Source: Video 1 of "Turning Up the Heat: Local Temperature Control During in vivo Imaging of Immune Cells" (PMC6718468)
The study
The authors build a low-cost, 3D-printed platform with a vacuum window that holds tissue of an anaesthetised mouse still under a microscope while sensing and regulating local temperature. They test it for blood flow measurement and for imaging leukocytes.

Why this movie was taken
It is a test of the window for imaging leukocytes at different tissue temperatures. The inside of an abdominal skin flap of a CX3CR1-GFP/+; NG2-DsRed mouse is held against a coverslip carrying an agarose gel with the chemoattractant MIP-2. Window heating is cycled on and off in 20 min intervals (setpoint 42 °C); a label gives the heat state. Cyan: Ly6G antibody (neutrophils). Gray: CD31 antibody (blood vessels). Red: NG2-DsRed (pericytes, which cover arterial vessels and appear as small dots along capillaries, but are absent from venous vessels). GFP is not among the colours listed for this movie. Single panel, Leica SP8 confocal, about 180 min; printed clock in h:mm:ss, about 36 s per frame (calculated from the clock). Scale bar 50 µm.

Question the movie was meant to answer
How do neutrophils in the skin behave over time, and does their behaviour depend on local tissue temperature?

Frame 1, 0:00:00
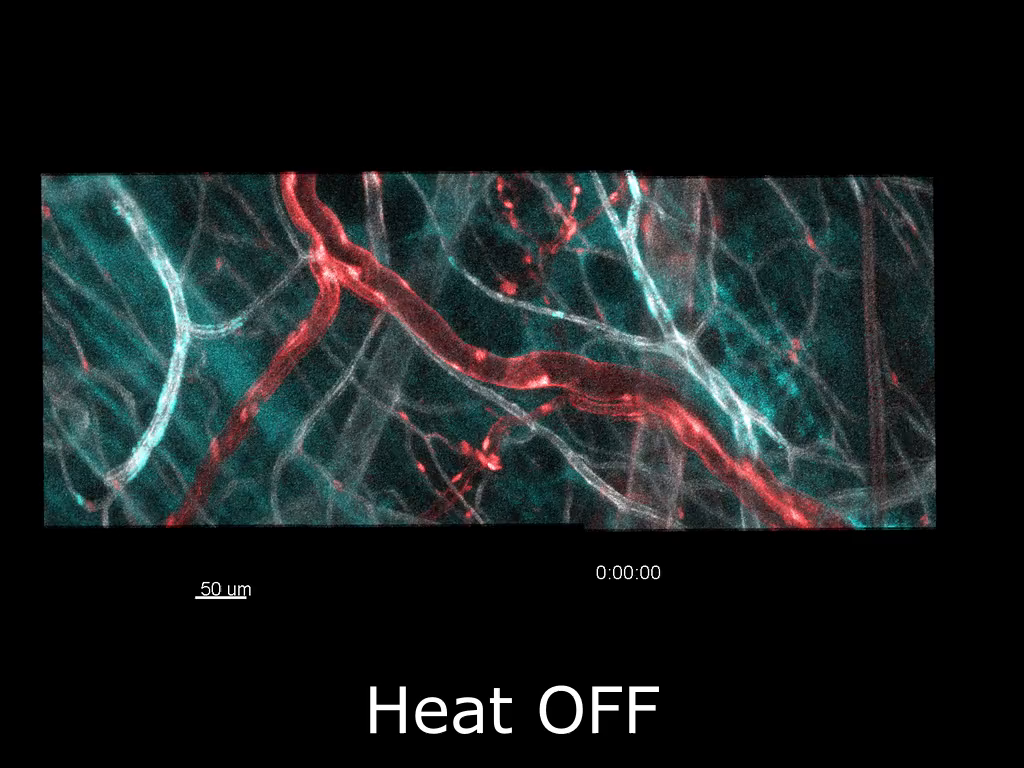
This skin flap holds a small vascular network and the neutrophils that can leave it. NG2-DsRed mural cells coat a branching arteriole and dot the capillaries as single pericytes, while the venules have CD31-labelled endothelium and no NG2 coat. Neutrophils normally exit through venules: selectins let them roll, chemokine signalling activates their integrins so they arrest and crawl, and then they cross the wall and migrate by actin-driven movement. MIP-2 from the gel should act through CXCR2 to drive this. Exposed skin tends to cool below core temperature, and cooling can slow both cell motility and local blood flow, so cycling the heat asks how far neutrophil behaviour is limited by temperature.

At the start, with heat off, recruitment has probably begun but looks modest. Ly6G signal lines the NG2-negative venules and is almost absent from the arteriole wall, as expected if neutrophils are adhering selectively to venular endothelium. Beside one venular junction, patchy Ly6G signal lies outside the vessels, with a few cell-sized clumps that may be neutrophils already in the tissue. The diffuse haze elsewhere is more likely free antibody or background than cells. A single frame cannot tell rolling, arrested and crawling cells apart, so it sets only the baseline distribution.

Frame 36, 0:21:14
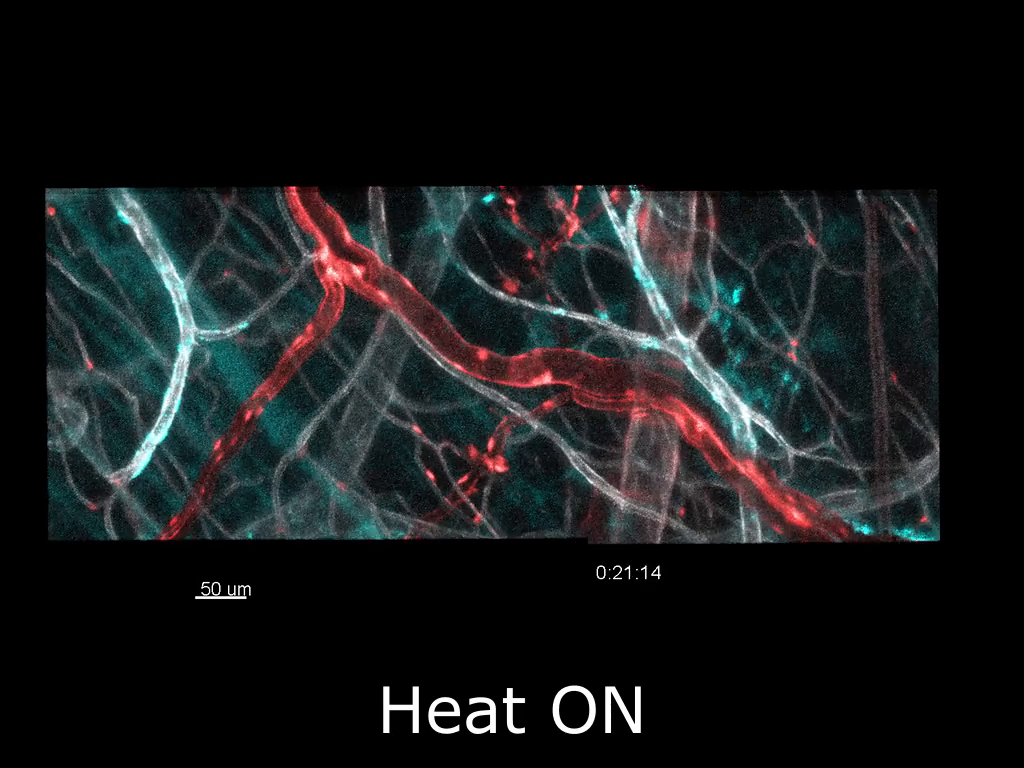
A neutrophil now appears to be migrating through the tissue while the skin is still unheated. Around 7–8 min, Ly6G signal curves off the NG2-negative venule just above its junction. A compact, bright cell then passes the neighbouring capillary and ends up beyond it, changing shape as it goes. If this is one cell throughout, it covered roughly 50 µm in its first 7 min, about 6–7 µm/min, and then barely shifted for the last 6 min. Its net displacement is only about 35 µm. Cool tissue therefore did not prevent a moderate crawl, and the stop shows how strongly one cell can pause without any change in the heater. Its exit through the wall is inferred rather than resolved. MIP-2 sensing through CXCR2 probably drives it.

The other clumps beside this venule hardly move, so they may be arrested neutrophils or tissue macrophages that have taken up antibody. My earlier reading of them as emigrated neutrophils is therefore uncertain. Ly6G still marks the venules, and the arteriole stays largely free of it.

Heating has only just begun, so this interval is essentially the unheated baseline. Brighter deep vessels now suggest a small focus shift, not a vascular response.

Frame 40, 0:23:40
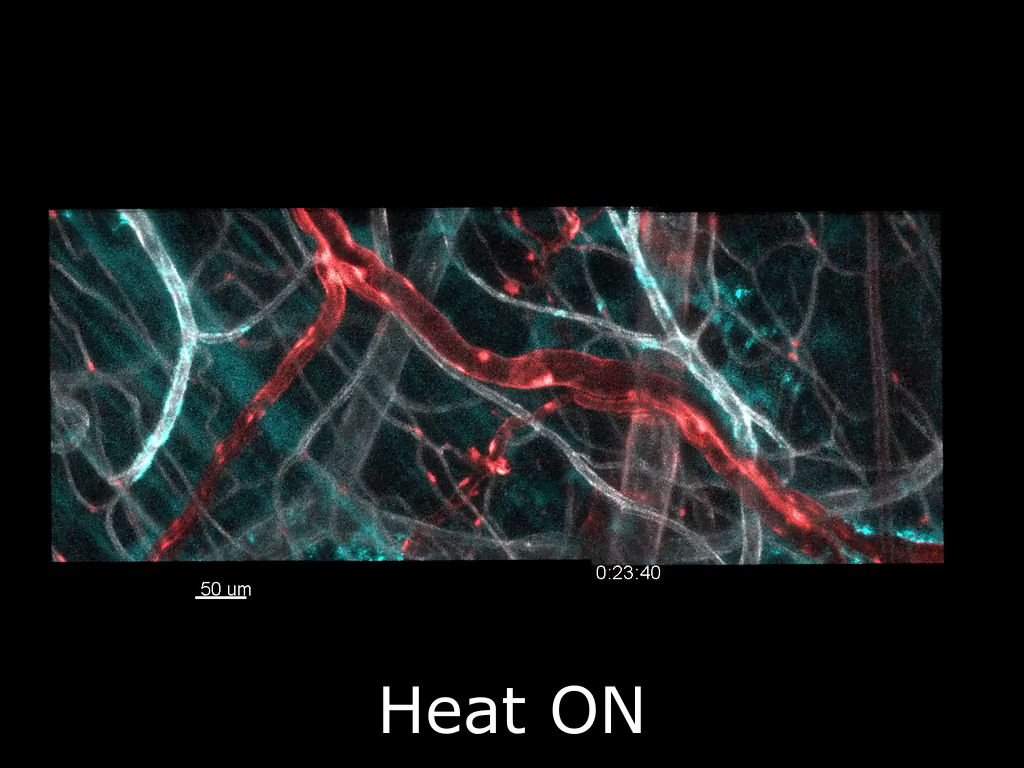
A second neutrophil is already crawling towards the first within the opening minutes of heating. A compact Ly6G-positive cell just outside the right-hand venule's junction becomes distinct by about 22 min and moves roughly 20 µm through the interstitium by the end, near 8 µm/min. It heads for the neutrophil that migrated earlier, which has settled beyond the small capillary and now shifts little and looks less compact. Both could be following MIP-2, or the first cell could be signalling to the second; the frames cannot tell these apart. The speed is only slightly above the first cell's unheated crawl, and the tissue is probably only partly warm, so this is not yet a temperature effect.

Elsewhere little changes. Ly6G-labelled cells still line the NG2-negative venules, the patch in one venule's side branch stays put for the whole 2.4 min as expected for firmly arrested cells, and the other clumps near the junction are fixed. The arteriole keeps its calibre, so there is no sign of heat-induced relaxation of its mural cells.

The granular Ly6G deposits appearing along the lower margin are not a burst of recruitment: the imaged area slid about 20 µm over the tissue, exposing material already there. That shift may reflect thermal expansion of tissue or window. These deposits could be neutrophil clusters or antibody taken up by macrophages.

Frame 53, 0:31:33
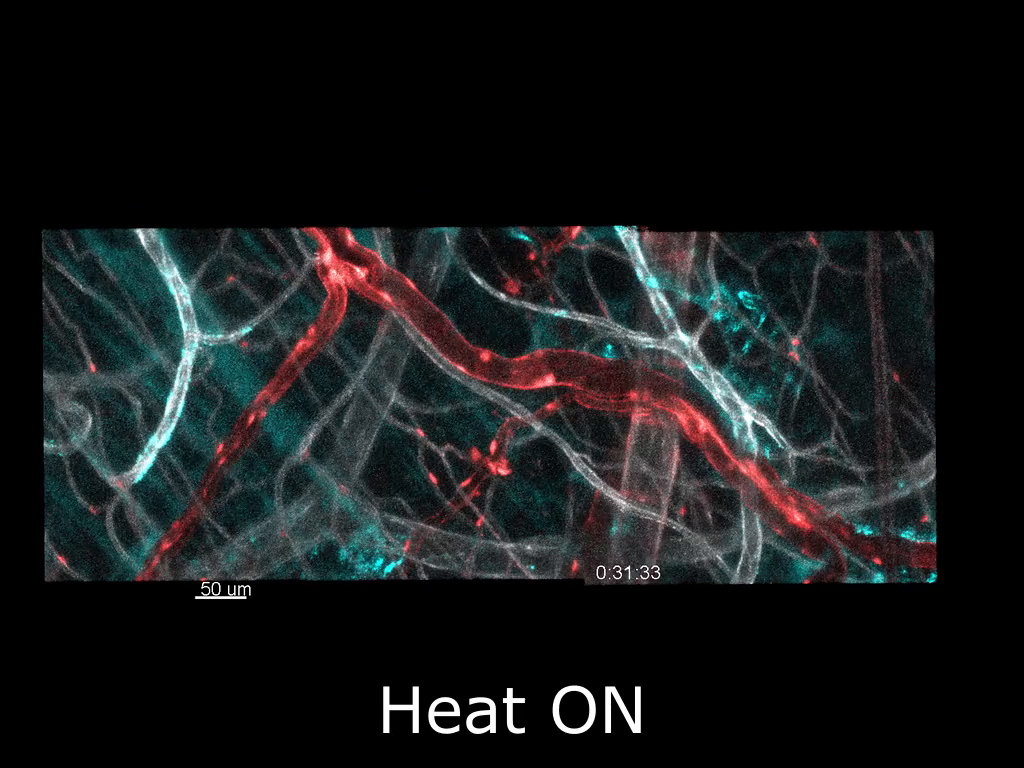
Around ten minutes into heating, neutrophils converge one after another on a single site beside the right-hand venule's junction. The second crawling cell covers another 20–25 µm by about 27 min and settles next to the first. Near 28 min, Ly6G signal on the venule wall just below the junction becomes a separate body and travels roughly 35 µm towards the same site in about 2.5 min, above 10 µm/min. Its start at the wall suggests emigration, although the crossing itself is not resolved. By the end, Ly6G signal also trails from the wall above the junction into the tissue, and the gathered cells form a looped outline about 30 µm long, too large for one rounded neutrophil. A compact cell also appears by about 28–30 min between this venule's side branch and the arteriole.

Repeated arrivals at one spot point to a local cue, perhaps from the first cells or from tissue damage, more than to a uniform rise in motility. Warming could still speed actin turnover and chemokine-receptor signalling, and continued MIP-2 diffusion would also raise recruitment with time, so one heating period cannot separate them.

The response is local: the fixed clumps below the site do not move, and Ly6G along the left-hand venule and the patch in its side branch stay put, as for firmly adherent cells. The arteriole keeps its calibre, giving no sign that vasodilation drives the change.

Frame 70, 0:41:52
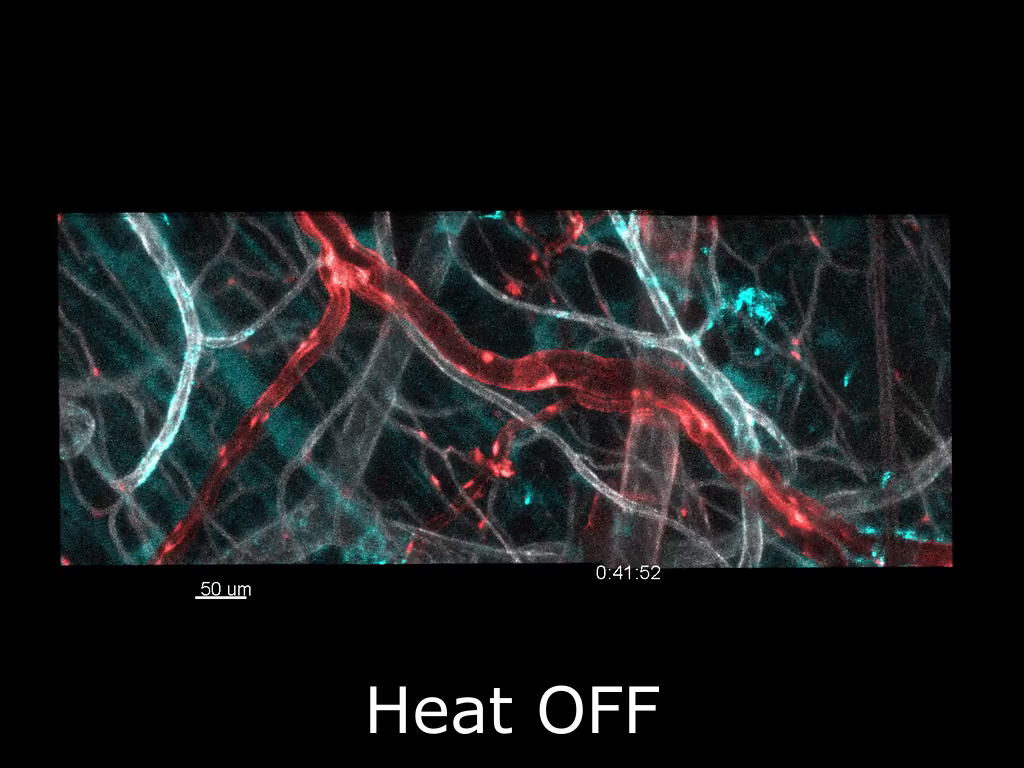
Neutrophils in the warmed tissue are now crawling and gathering into a cluster beside the right-hand venule's junction. The loose looped outlines condense into a dense Ly6G mass about 40 µm wide, already bright by 36 min, and by the end a Ly6G trail links it to the venule along a small branch. This resembles swarming, in which clustered neutrophils elsewhere release LTB4 and CXCL2 to attract others; that relay is a guess here.

Two other cells support faster motility. One travels beside the arteriole toward the venule, and another crosses the interstitium below it; each covers about 60–70 µm in under 7 min, near 10 µm/min against a few at baseline. The lower cell slows and rounds before heating stops, so cooling did not start its slowing.

Heat went off only about 2–3 min ago, so the tissue is probably still warm. The tissue slides back about 17 µm, taking the lower-margin deposits out of view and supporting thermal expansion as the cause of the earlier shift.

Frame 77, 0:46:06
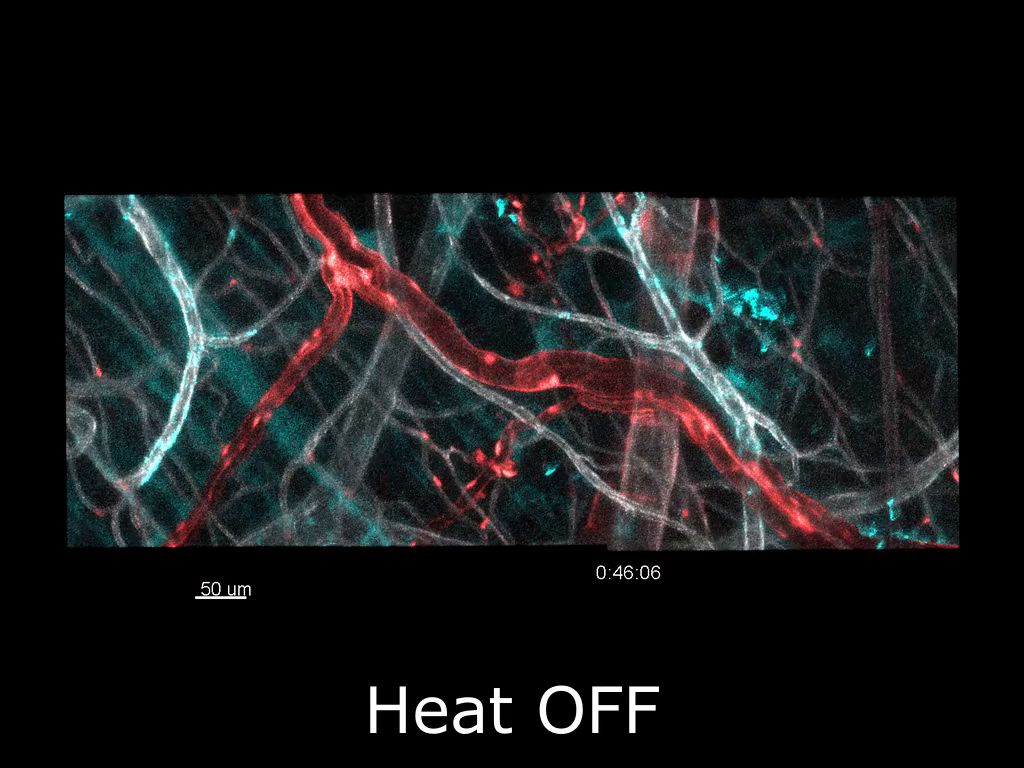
Neutrophil motility persists through the first several minutes without heat. The lone cell below the arteriole, which had rounded up, repolarises into an elongated shape and crawls about 35 µm past the pericyte-dotted capillaries. It covers most of that in the first 2 min, at more than 10 µm/min, then slows to roughly 4 µm/min. Its earlier rounding was therefore a pause, not the end of its migration. The later slowing could mean cooling is reducing actin turnover, but stop-and-go crawling looks the same in one cell.

A cell beyond the cluster appears to move a similar distance, while Ly6G signal near the lower arteriole shifts the opposite way, so these cells show no common heading toward the cluster. The cluster persists with a looser outline and small satellites, without clear growth, which neither confirms nor excludes swarming signals.

The venules keep their Ly6G lining and the arteriole its calibre. Continued tissue sliding, about 17 µm, brings the Ly6G clump at the upper margin into view, so it is not new recruitment.

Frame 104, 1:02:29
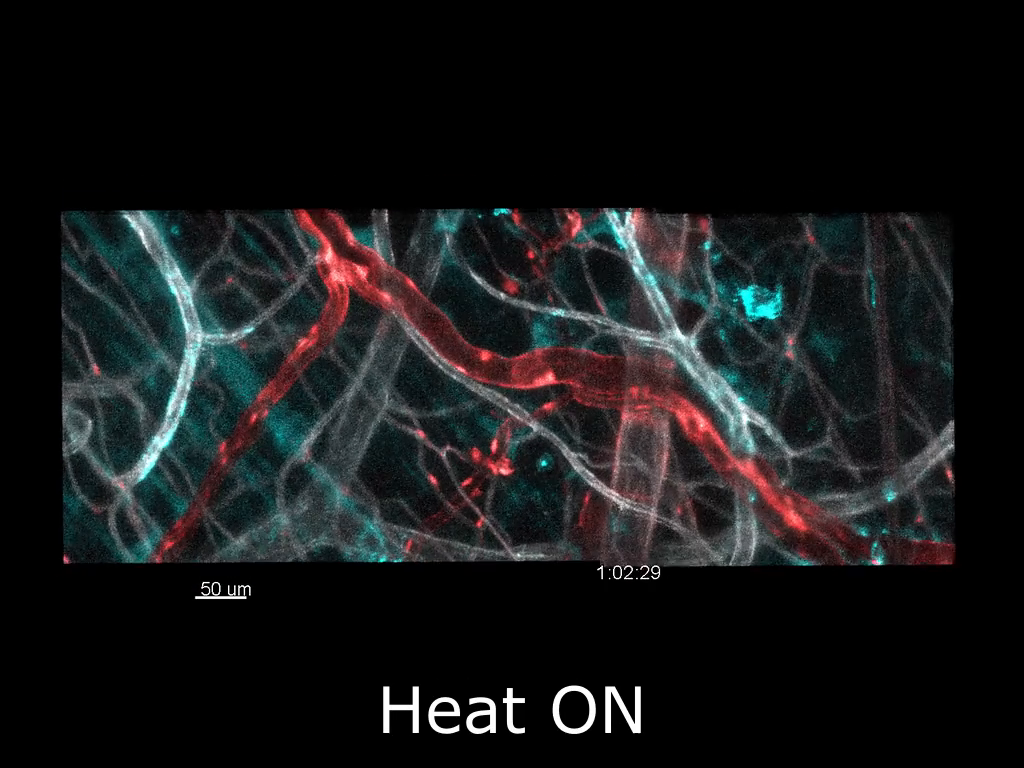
Neutrophil migration largely stalls as the unheated period continues. The lone cell below the arteriole rounds up by about 54 min and stays beside the same pericytes through the end. The cell near the lower arteriole also shortens and rounds with little net movement. Losing the polarised shape fits cooling-reduced actin turnover, though pausing or local retention signals could do the same.

The stall is not universal. Beyond the cluster, a neutrophil reaches a thin vessel and creeps along it at about 3 µm/min, seems to pause near 57–59 min, then stretches and advances roughly 25 µm in 3 min after heating resumes. One cell this soon is only suggestive of rewarming.

The cluster tightens into a dense mass about 40 µm wide while its satellites disappear, probably by joining it, so close-range aggregation continues in unheated tissue. The tissue again slides after heating starts, further supporting thermal expansion. Ly6G along the venules looks weaker at the end, but focus also shifts, so detachment is not established.

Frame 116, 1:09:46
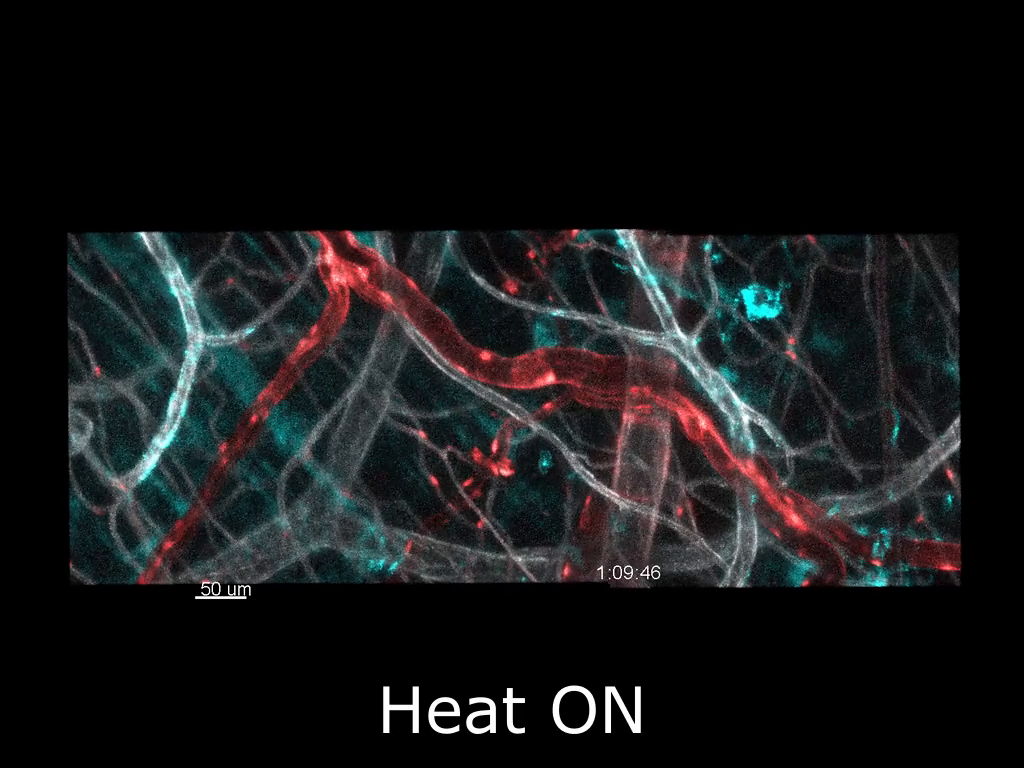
By roughly ten minutes into the second heating period, some neutrophils move again while others stay put. The rounded cell that had stalled near the lower arteriole appears to repolarise and advance about 65 µm along a thin vessel toward the cluster's level. It moves little until about 1:06 and then exceeds 10 µm/min near the end. A delayed acceleration fits tissue warming and faster actin turnover, but it is one cell and stop-and-go migration could match it. The lone cell beside the pericytes stays put, its outline only spreading slightly, so warmth alone does not restart every neutrophil.

Beside the upper right-hand venule, a thin Ly6G-positive shape appears around 1:06 and changes form within about 20 µm of the wall. It may be a neutrophil leaving the vessel, though no crossing is resolved. Ly6G signal also enlarges near the lower arteriole, suggesting local gathering, but sliding tissue brings some margin deposits into view. The cluster keeps shifting its outline without growing, giving no evidence of an amplifying swarm, and the arteriole keeps its calibre.

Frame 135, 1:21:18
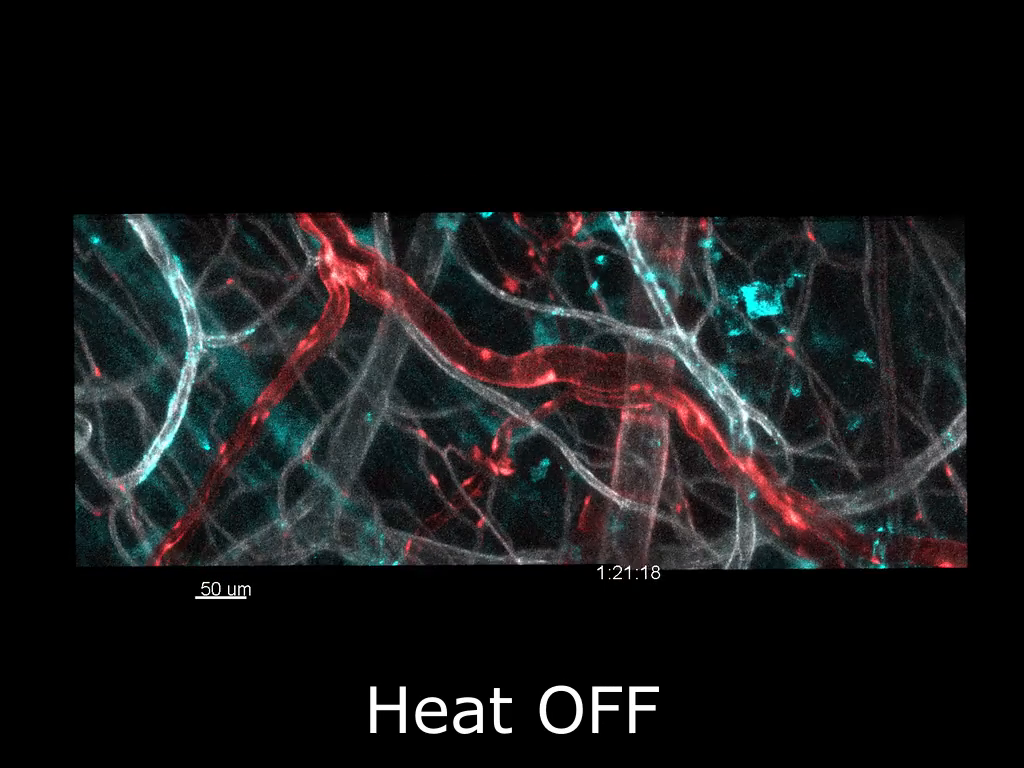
Neutrophils are probably leaving the upper right-hand venule and dispersing into warmed tissue. The thin shape noted beside its wall becomes an elongated cell clearly outside the vessel by about 1:13. A second lies beside it by 1:19, and the two end about 25 µm apart, which favours emigration although no wall crossing is resolved. From about 1:17, compact Ly6G spots stand out along the same venule, probably adherent neutrophils that could supply further exits.

The cell on the thin vessel beyond the cluster apparently continues, with net progress of about 75 µm: it creeps at a few µm/min from about 1:11 to 1:19, then moves faster around heat-off. Its pace therefore does not simply follow the heater, although the tissue is probably still warm. The lone pericyte-side cell changes outline but stays put through the whole heated period, so local adhesion or retention may outweigh temperature.

The cluster persists, with scattered Ly6G-positive satellites but no clear growth. The arteriole keeps its calibre, and the tissue slides again after heat-off.

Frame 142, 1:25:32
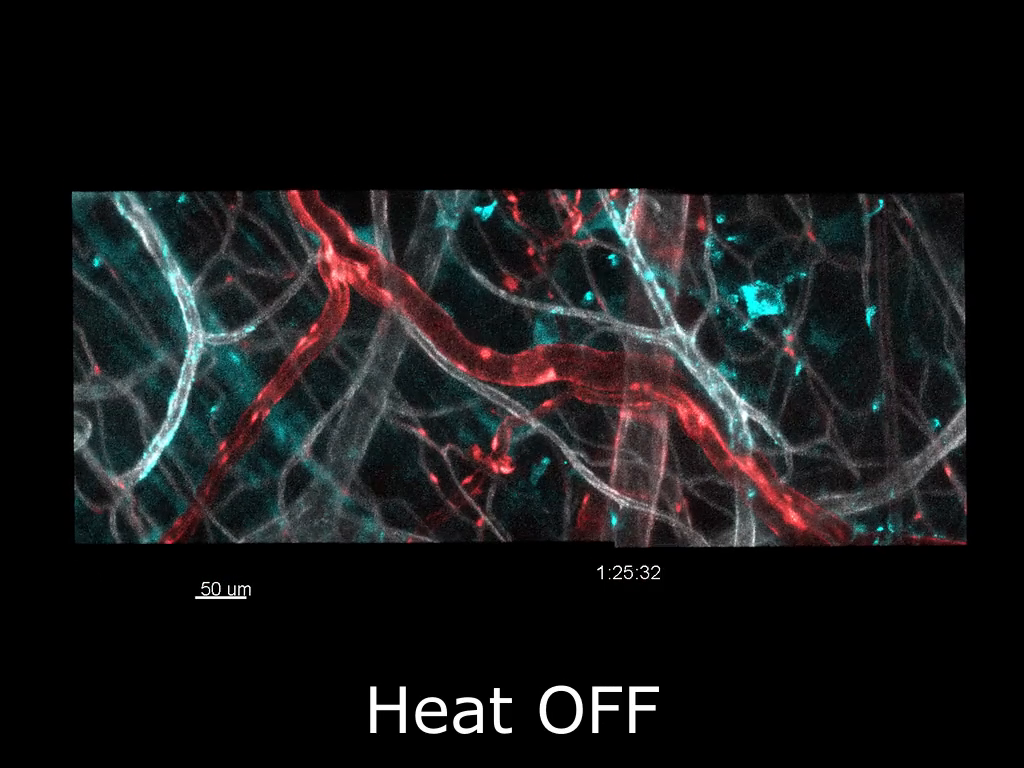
Neutrophil migration in the interstitium continues, and in places is brisk, through the first minutes without heat. The cell near the thin vessel beyond the cluster elongates along that vessel and covers about 40 µm in 4 min, near 10 µm/min, hardly advancing at the end. Another, nearer the junction's lower branches, moves about 30 µm in the first 2 min, then rounds up and stays put. A third creeps steadily for about 20 µm toward a pair of pericytes. All three head broadly the same way, which could mean a shared cue or vessel-guided crawling, though none joins the cluster.

The tissue may still be warm, so continued motility does not exclude temperature dependence; one stop beside continued movers points to individual pausing as much as cooling.

Beside the upper venule, the two presumed emigrants separate to about 40 µm, supporting dispersal outside the wall. The cluster, the pericyte-side cell and the arteriole's calibre show little change.

